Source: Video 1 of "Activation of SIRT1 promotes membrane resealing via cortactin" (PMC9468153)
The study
The authors injure the plasma membrane of cultured cells and isolated mouse muscle fibres with a laser, film the response, and test the roles of the deacetylase SIRT1, its activator resveratrol and the actin-binding protein cortactin.

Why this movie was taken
It is the vehicle (DMSO) control for the comparison with resveratrol-treated cells. The cells are C2C12 mouse myoblasts in medium containing FM 1-43 (green), a membrane-impermeable fluorescent dye; its influx after injury is used to monitor membrane resealing. Single confocal panel, 100x objective. A 1 µm x 1 µm area is irradiated with a 405 nm laser, 15 times over 20 s in total. By protocol, sites are chosen near the centre of concave cell edges not touching other cells; the site is not marked in the frames shown. Images are taken every 5 s for 20 s before injury, during or just after irradiation, and every 5 s for 4 min afterwards. No clock or scale bar is printed.

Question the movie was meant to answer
In vehicle-treated myoblasts, does FM 1-43 fluorescence change after laser injury, and if so where, when and by how much?

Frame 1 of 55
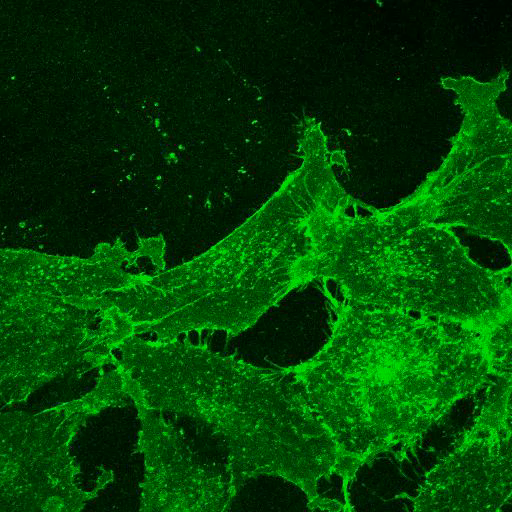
These C2C12 myoblasts, the precursors of muscle fibres, are at rest with no sign of a wound, and their plasma membranes are keeping FM 1-43 out of the cytoplasm. The dye fluoresces strongly only in lipid and cannot cross an intact bilayer, so it outlines cell margins, ruffles and the thin processes bridging gaps between neighbours, while the cell-free spaces stay dark. Puncta scattered over the cell bodies are probably endocytosed vesicles carrying dyed membrane, though some may be small surface folds. The brighter patch over one cell probably reflects clustered endosomes or folded membrane, and it belongs to the baseline. Smooth concave edges span between protruding corners, a shape that suggests cortical tension; such free edges are the kind targeted here.

A laser hole should let in calcium and dye together. In other cells, calcium drives vesicle exocytosis, annexin assembly and actin remodelling at the wound, and cortactin supports branched actin through Arp2/3. Dye that enters lights up internal membranes, so local brightening should continue while the hole leaks and slow once it reseals. This vehicle-treated cell will show how myoblasts repair without resveratrol, and the existing membrane and vesicle signal is the level against which entry must be judged.

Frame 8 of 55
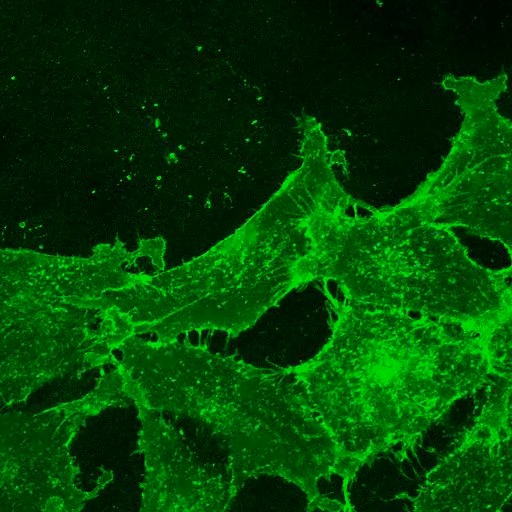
The elongated myoblast with the long concave free edge has probably just been wounded, and FM 1-43 is starting to leak in. Its membrane held through the first several frames. Then a faint, diffuse haze appeared just inside the middle of that edge, first hinted at one frame ago and now clearer and wider. The position fits the targeting protocol, although the laser site is unmarked. The haze blurs the discrete puncta beneath it, as expected if dye is reaching cytoplasmic membranes such as ER and vesicles near the hole; video compression may exaggerate its smoothness.

The signal remains local, probably because entry has only begun and nearby membranes bind the dye as it arrives. The cell keeps its edge and shape, with no visible retraction or bleb, so this looks like a small breach rather than collapse. Neighbours show no comparable new patch, and the bright cluster in the cell below was there before. Calcium is presumably entering too, but neither it nor repair proteins are labelled, and resealing cannot yet be judged.

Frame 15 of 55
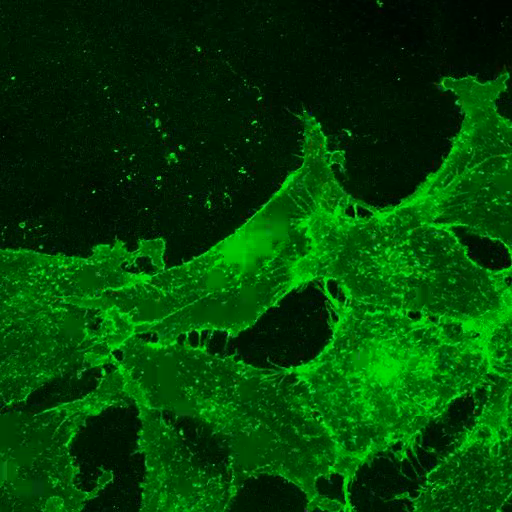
The wounded myoblast is taking up FM 1-43 at its fastest local rate, so its membrane is not yet sealed. The signal strengthens first just inside the concave edge, forming a distinct bright core within a frame or two, and by the end of these 35 s the core has made about four fifths of the gain that separates it from baseline in the brightest frames of this rise. It also widens, deeper into the cell and along the edge toward the protruding corner. This supports the earlier reading of a local breach.

A freely diffusing small molecule would probably spread through the cell within this time. The persistent gradient therefore suggests that ER and vesicle membranes capture the dye near its entry point. Vesicles gathering or fusing at the wound could add dyed membrane too, and this label cannot separate the two. Fainter smooth patches in neighbours look like compression and are not evidence of entry.

The edge beside the wound and the bridges to the neighbour hold, with no bleb. The tip of the protruding corner does change: its ragged outer ruffle draws in, narrowing the tip by about a quarter and leaving slender filopodia. That is probably ordinary lamellar turnover, though a response to injury cannot be excluded.

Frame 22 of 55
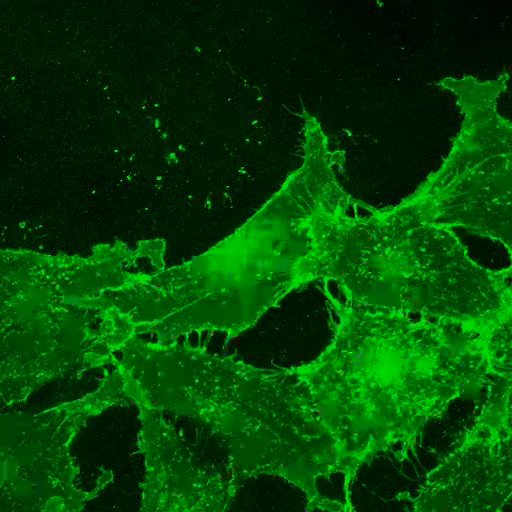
The wounded myoblast is still gaining FM 1-43, but now mostly by broadening rather than by brightening its core. Over about 35 s the core inside the concave edge brightens only slightly, while the hazy area grows about two and a half times, along the cell body away from the protruding corner and deeper toward the opposite margin. Its brightest part lies slightly farther inward. Averaged over the cell, the signal climbs about as much as in the previous 35 s, and far more than in neighbours, so uptake has not clearly slowed.

Membranes nearest the hole may be close to saturation, so that newly entering dye binds farther away. Dye already inside may also be passing along connected ER membranes, but redistribution alone would be expected to dim the core, and it does not. A plateau in total cell signal, the usual FM 1-43 criterion for successful repair in laser-injured myoblasts (PMC7432481), has not been reached.

The free edge remains continuous, with no visible bleb, retraction or cap of dyed membrane at the wound. Annexin or cortactin-dependent actin repair may be under way, but neither is labelled. The bright cluster in the neighbour predates injury and looks smoother through compression.

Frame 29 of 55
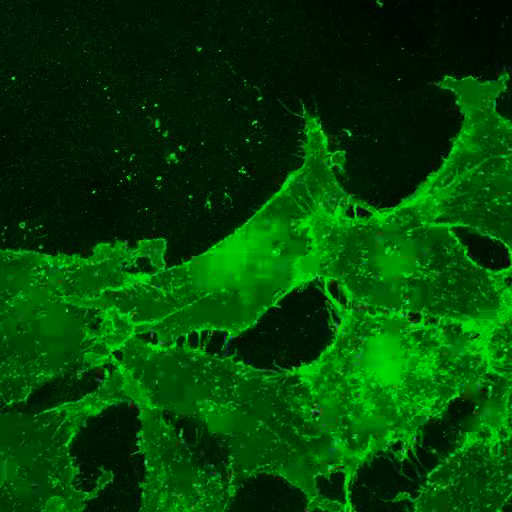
The wounded myoblast has stopped brightening at its core but is still accumulating FM 1-43 around it. Over these 35 s the core inside the concave edge stays essentially flat, while the haze widens by nearly half, mainly deeper into the cell and away from the protruding corner. The cell-wide signal rises about half as much as in the previous 35 s, and neighbours hardly change, so net uptake has probably slowed without ending a little under two minutes after the haze first appeared.

Partial resealing would reduce the supply in this way. A continuing leak into membranes that are already saturated beside the hole would also give a flat core with a spreading surround, and the spread seen here keeps that possibility open. Compression now leaves much of the cell unrefreshed from frame to frame, so the slowing may be overstated.

The far end of the cell remains dim, so dye is probably being captured by ER and vesicle membranes rather than equilibrating through the cytosol.

The free edge and the bridges to the neighbour persist. At the protruding corner the filopodium pointing away from the cell has grown to more than twice its starting length, which probably reflects continuing actin polymerisation there.

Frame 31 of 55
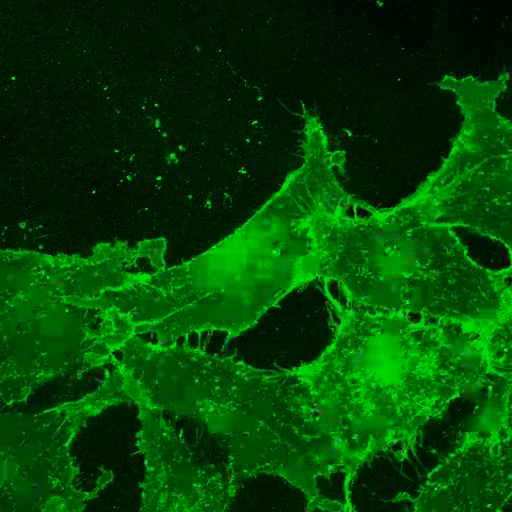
The wounded myoblast keeps a steady FM 1-43 core over these 10 s, while the haze around it edges outward a little further. The small cell-wide gain is about the pace of the preceding 35 s and is larger than the change in most neighbouring regions, so a slow increase seems to continue about two minutes after the haze first appeared. Compression refreshes only part of the cell in each frame, so the size of that gain is uncertain.

The core does not fade, which fits dye held in internal membranes. A flat core is not by itself evidence of a closed wound, because membranes there may have little room left for dye while later arrivals bind farther away. The free edge and the contacts with neighbours are unchanged, so the cell is not visibly failing. A steady total signal over the coming minute would strengthen the case for resealing, while a further rise would weaken it.

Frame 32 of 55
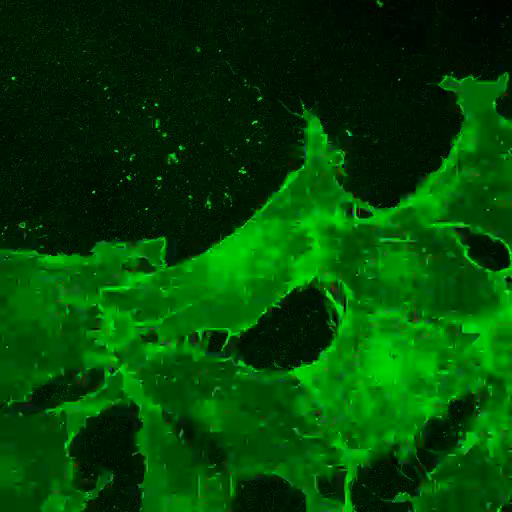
The wounded myoblast proves to hold more FM 1-43, spread more widely, than the preceding frames showed. Fine processes, ruffles and puncta blur simultaneously in every cell, injured or not, so this is a video compression refresh rather than filopodia withdrawing or vesicles fusing. It matters because compression had been carrying old brightness forward in parts of each cell, and this frame redraws them.

After redrawing, the core inside the concave edge is almost unchanged, so its levelling off is real. The surrounding cytoplasm is clearly brighter: the hazy area is about half as large again and now reaches toward the protruding corner, deeper, and toward the far end. Neighbours shift much less on average, and in both directions, so most of this step is probably dye that entered or spread gradually over the preceding minute or more but went undisplayed, not a 5 s burst.

The earlier apparent slowing was therefore exaggerated. The patchy texture could reflect dye on ER and vesicle membranes, but neighbours gain similar mottling. The free edge stays continuous. Slow continued entry and gradual redistribution remain as plausible as a wound that has just closed; later frames should be compared with this one.

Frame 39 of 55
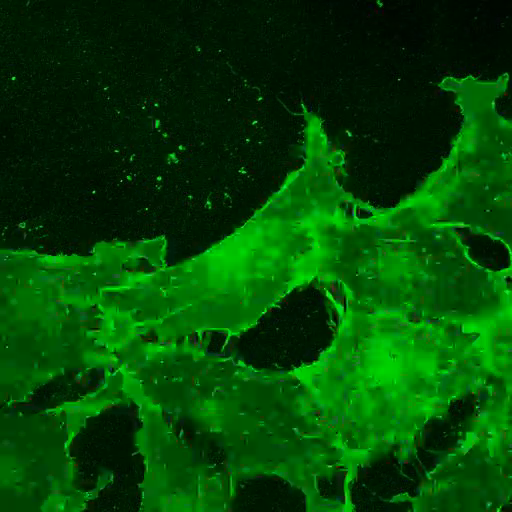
The wounded myoblast shows little further FM 1-43 gain over these 35 s, about 2 min 40 s after the haze first appeared. The core inside the concave edge neither brightens nor widens, and the haze and the cell-wide signal change by about as much as neighbouring cells do. This is the first interval in which the wounded cell does not clearly outpace them, which fits a membrane that has closed or is leaking only slowly.

The evidence is weaker than the steadiness suggests. Compression carries roughly three quarters of the cell's signal unchanged from one frame to the next, and the preceding redraw showed that a gradual gain can stay hidden this way.

The cell is still active: the filopodium pointing away from the protruding corner shifts and lengthens somewhat, and the small loop beside that corner becomes a rounder ring. The filopodium probably reflects ongoing actin turnover, while the loop may be a curling ruffle or a small bleb, though part of its change is sharpening after the refresh. Both lie away from the dye core, so I would not read them as the repair itself. The free edge and cell contacts persist, with no sign of the cell failing.

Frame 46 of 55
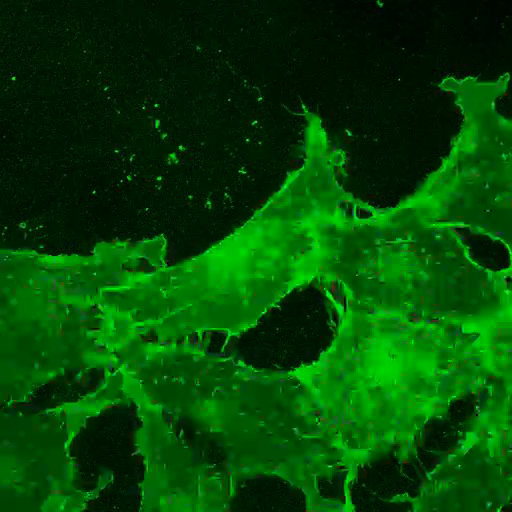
The wounded myoblast's FM 1-43 core stays level over these 35 s, to about 3 min 15 s after the haze first appeared, but the dimmer cytoplasm toward the far end brightens very slightly. The gain is far smaller than in the early rise, though it slightly exceeds that of most neighbours. Dye slowly passing along internal membranes would produce it, as would a small residual leak. Net entry is therefore low at most, and a closed or nearly closed membrane is plausible but not shown.

Compression still leaves most of the cell unrefreshed between frames and could hide a larger slow gain. Bleaching could also offset a slow leak; steady neighbours do not exclude this, because their surface membranes can pick up fresh dye from the medium. The lasting core mainly records earlier entry held in internal membranes.

At the protruding corner the filopodium pointing away from the cell shortens after its earlier extension, and a thin one on the other side appears and fades, so these protrusions are fluctuating rather than growing steadily. The small ring beside them persists without growing, so it is not an expanding bleb. The free edge and cell contacts hold.

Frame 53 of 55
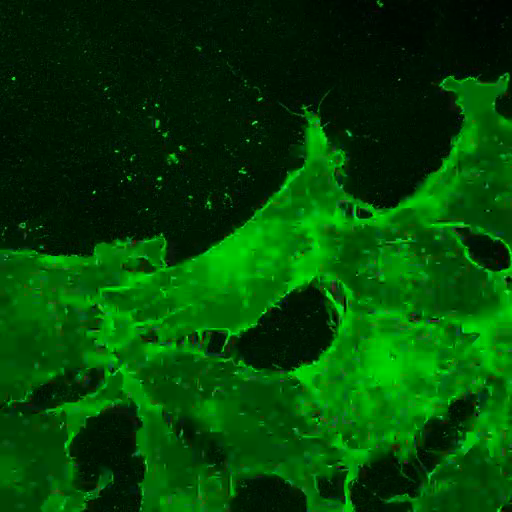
The wounded myoblast's FM 1-43 core remains level through these 35 s, to nearly 3 min 50 s after the haze first appeared, while the cytoplasm deeper in and toward the far end continues to brighten slightly. Neighbouring cells stay essentially flat over the same interval, so this creep probably belongs to the wounded cell. It is much slower than the first minute's rise. Dye redistributing along ER from the core could contribute, but the core does not dim in exchange, so a small residual leak remains possible. The membrane has probably closed largely, if not completely; compression prevents a firmer statement.

The far end is still much dimmer than the core, so the dye has not equilibrated through the cell.

At the free corner a thin filopodium on the side away from the concave edge goes from barely visible to one of the longest there within about 10 s, while the upright one between it and its partner shrinks to a stub. Such an abrupt appearance suggests a process swinging into the focal plane at least as much as actin polymerisation. The filopodium pointing away from the cell keeps fluctuating in length. All of this lies far from the dye core and says little about repair at the wound.

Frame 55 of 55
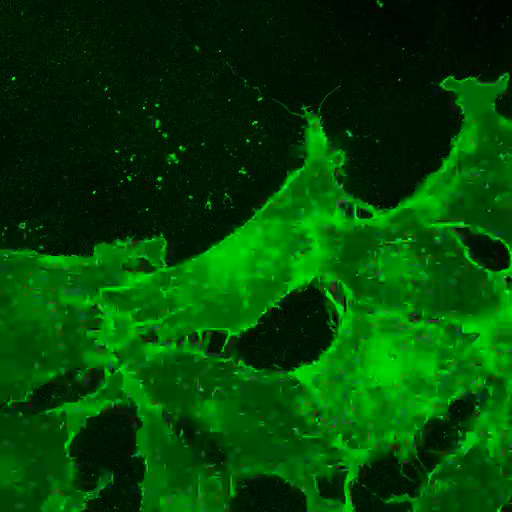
The wounded myoblast ends the recording with a level FM 1-43 core, about 4 min after the haze first appeared, and with almost no further change in the haze over these 10 s. Dye that entered early is probably held in internal membranes behind a plasma membrane that is largely closed, although the slow creep toward the far end over the preceding minute leaves a small leak possible.

The edge beside the core is neither bulged nor indented to any clear degree. In related work, control C2C12 cells formed an outward bulge of patched membrane at the wound by about 4 min (PMC6594621); none is evident here, though the redrawn edge is coarse.

At the free corner the two long filopodia reach slightly farther out, the one pointing away from the cell mostly in the last 5 s. It has repeatedly lengthened and shortened, so this may be actin turnover or bending into the focal plane.

For this vehicle-treated cell, then, dye rises locally beside the free edge, fastest in the first 40 s or so, and the core levels off after little more than a minute while the surrounding haze keeps spreading. The core's displayed signal above background ends at roughly 1.7 times baseline. Whether resveratrol speeds resealing depends on comparing many cells; cortactin's role cannot be judged here.

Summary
The intact plasma membrane of these C2C12 myoblasts excludes FM 1-43, which marks the cell surface and probably endocytosed vesicles. A breach lets dye reach internal membranes, where it fluoresces, so a local rise reports entry and a plateau in total cell signal suggests resealing (PMC7432481). The elongated myoblast kept dye out for about 30 s. Haze then appeared inside its concave free edge (frames 7-8, 30-35 s by frame count) and formed a bright core that made about four fifths of its rise by frame 15 (70 s) and was nearly level by frame 22 (105 s). The haze around it kept spreading, and the cell-wide signal kept rising, through frame 31. A full compression redraw at frame 32 (155 s) revealed further dye in the surrounding cytoplasm that earlier frames had not displayed. After that the core stayed flat to frame 55 (270 s), while the deeper and far parts of the cell crept up slightly. Net entry slowed strongly and the membrane probably closed in large part, but complete resealing is not shown. The cell kept its edge and contacts, with no wound bleb or bulge; its free corner narrowed and extended fluctuating filopodia. Calcium, annexins and cortactin were not labelled, so the repair mechanism was not seen.

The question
Yes: FM 1-43 fluorescence rises in the wounded vehicle-treated myoblast, beside the middle of its concave free edge. Frame 1 shows the baseline, frames 8 and 15 the onset and fast rise, frames 22-31 a nearly flat core inside a spreading haze, frame 32 the true wider extent, and frames 32-55 a flat core with slow creep elsewhere. Above background, the core's displayed signal ends at about 1.7 times baseline and the cell average at about 1.4 times, against roughly 1.04 to 1.13 times in neighbours. These are display values from a compressed video, not calibrated dye content. Where and when the rise begins is clear; when it ends is not, because from frame 9 or so much of the cell, and after frame 32 about three quarters of it, is carried unchanged between frames. The laser site is unmarked, and one cell cannot represent the vehicle group or show a resveratrol effect.

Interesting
1. The core levels off while the haze around it continues to widen (frames 22-32). Membranes near the hole may saturate while dye still enters, or dye may move through connected ER as entry slows. I am confident that the two differ in time, unsure of the cause. Uncompressed images, an ER marker and a soluble dye that does not bind membranes would separate these.

2. The haze begins against the free edge, but its brightest zone settles slightly inside it rather than forming a cap (frames 7, 22 and 55), and no outward membrane bulge is evident, unlike control C2C12 cells in related work (PMC6594621). It may reflect dense ER or Golgi near the nucleus, or vesicles gathering there. Confidence in the cause is low. Marking the site, labelling nucleus and organelles, and taking z-stacks would test this.

3. The free corner loses its ragged ruffle and narrows soon after injury (frames 8-15), and its filopodium pointing away from the cell more than doubles in length by frame 29, then fluctuates. Another long filopodium appears abruptly near the end (frames 50-52), perhaps swinging into focus. Injury calcium might stimulate actin protrusion at a distance, but ordinary motility is equally plausible. I am fairly sure of the shape changes and very unsure of any link to injury. LifeAct and calcium imaging in wounded and sham-irradiated cells would test it.

